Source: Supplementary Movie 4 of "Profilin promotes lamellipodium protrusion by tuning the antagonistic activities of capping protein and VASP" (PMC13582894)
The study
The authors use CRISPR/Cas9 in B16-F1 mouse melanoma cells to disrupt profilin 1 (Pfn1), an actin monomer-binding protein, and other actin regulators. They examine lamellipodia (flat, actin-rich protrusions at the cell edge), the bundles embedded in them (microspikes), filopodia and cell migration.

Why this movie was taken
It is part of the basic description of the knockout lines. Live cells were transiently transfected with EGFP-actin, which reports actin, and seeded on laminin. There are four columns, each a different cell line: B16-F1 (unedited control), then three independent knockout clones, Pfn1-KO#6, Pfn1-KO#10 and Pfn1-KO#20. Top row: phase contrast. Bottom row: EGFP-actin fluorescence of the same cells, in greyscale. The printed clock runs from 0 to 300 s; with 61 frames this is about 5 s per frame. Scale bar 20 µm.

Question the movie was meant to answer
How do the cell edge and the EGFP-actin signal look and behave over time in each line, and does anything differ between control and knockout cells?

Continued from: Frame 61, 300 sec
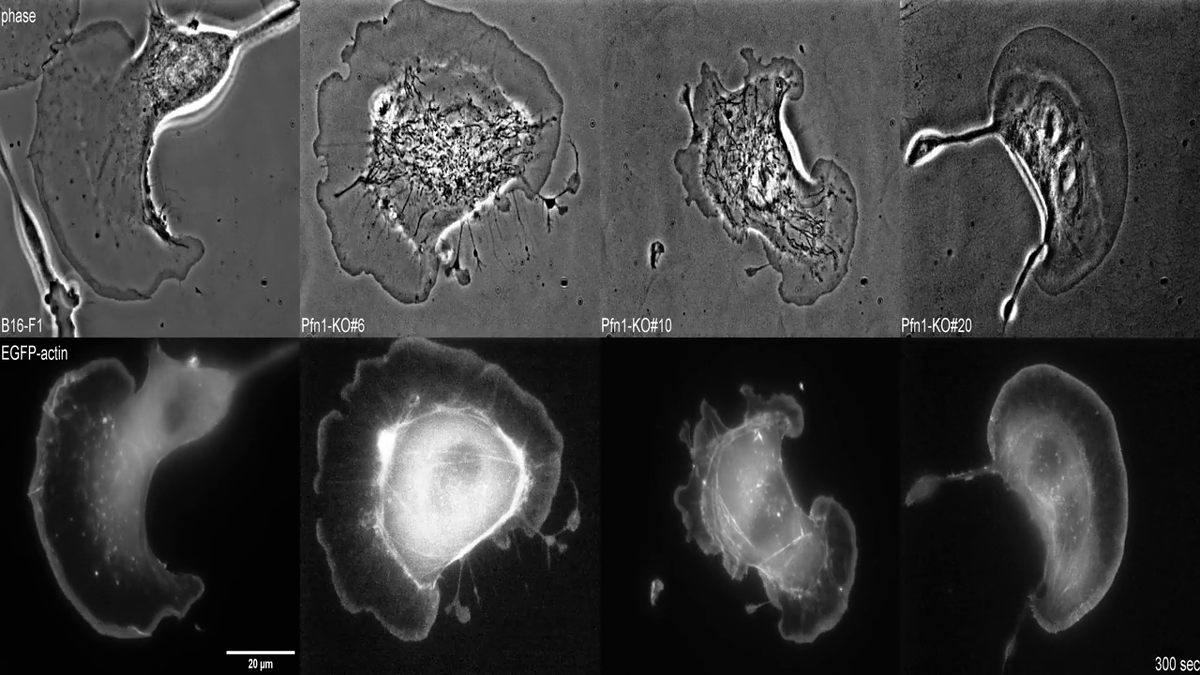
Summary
B16-F1 cells protrude when branched actin assembles against the membrane faster than rearward flow and retraction remove it; Pfn1 normally supplies monomers to growing barbed ends. All four cells kept some protrusion for 300 s. The control front advanced roughly 12 µm, at about 3 µm/min until 160 s and then slowing. Its microspikes were distinct and slanted at 0 s, tilted and curved by 160 s, and mostly laid into a continuous rim by 300 s. Pfn1-KO#20 advanced 6 to 9 µm with a smooth, thin-rimmed front, while its side arm narrowed to a tether and swellings travelled up its tail toward the cell body. Pfn1-KO#6, spread almost all round at 0 s, advanced its upper margin by up to about 8 µm. It lost sheet on one flank from about 25 s, began refilling that bay by 120 s, and lost its lower margin from about 85 s, leaving anchored retraction fibres by 240 s. Its opposite rim folded from about 220 s and split into scallops after 260 s. Pfn1-KO#10 lost part of its lower lobe abruptly at 75 to 80 s, and the remaining strip became a stalk by 240 s, while the same lobe advanced 5 to 9 µm. Tension acting on uneven adhesion probably drove these losses.

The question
The movie answers this partly. It shows clearly that cells without Pfn1 form, maintain and advance actin-rich lamellipodia (0 to 300 s, all three clones). Two differences point the same way. The control front moved farther than the best-advancing edge of any knockout, mainly before 200 s; control and KO#20 moved at nearly the same rate afterwards. The control also had prominent microspikes until about 240 s, while KO#20 had almost none and KO#6 few, although KO#10 carried short bundles in its lower lobe. The authors report slower protrusion and scarce microspikes in these lines from more cells, so both probably reflect Pfn1 loss; with one cell per line this movie alone cannot prove it. Sheet loss in KO#6 and KO#10 (25 to 300 s) is not shared by KO#20 and cannot be assigned to Pfn1. EGFP-actin brightness cannot be compared because expression varies, and this movie does not measure actin turnover directly.

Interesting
First, KO#6 goes from nearly radial to one-sided: its lower flank ends as a taut margin along thick bundles, while the upper margin keeps advancing and the bay beside it refills. This could be tension-driven symmetry breaking. I am fairly sure of the shape change, unsure of the cause. Blebbistatin or a ROCK inhibitor, with traction-force imaging in control and knockout cells, would test it.

Second, sheet in KO#6 and KO#10 fails locally, sometimes within 5 s, beside edges that hold. Pfn1 loss might weaken adhesion through Ena/VASP, whose loss reduces adhesion and traction forces (PMC7239657). But a control cell in Supplementary Movie 3 also ends with a ragged, receding margin, so this need not be a knockout trait. Confidence is low. Scoring many cells matched for spreading, with a paxillin marker and Pfn1 re-expression, would separate these explanations.

Third, control microspikes tilt, converge and merge into the rim as the front slows. Assembly at the membrane is known to drive lateral flow of microspikes (PMC7239657), so slower advance may let bundles lie down. The association is visible once, and softer focus may exaggerate it. Tracking bundle tips with labelled VASP or fascin while photobleaching actin would test it.

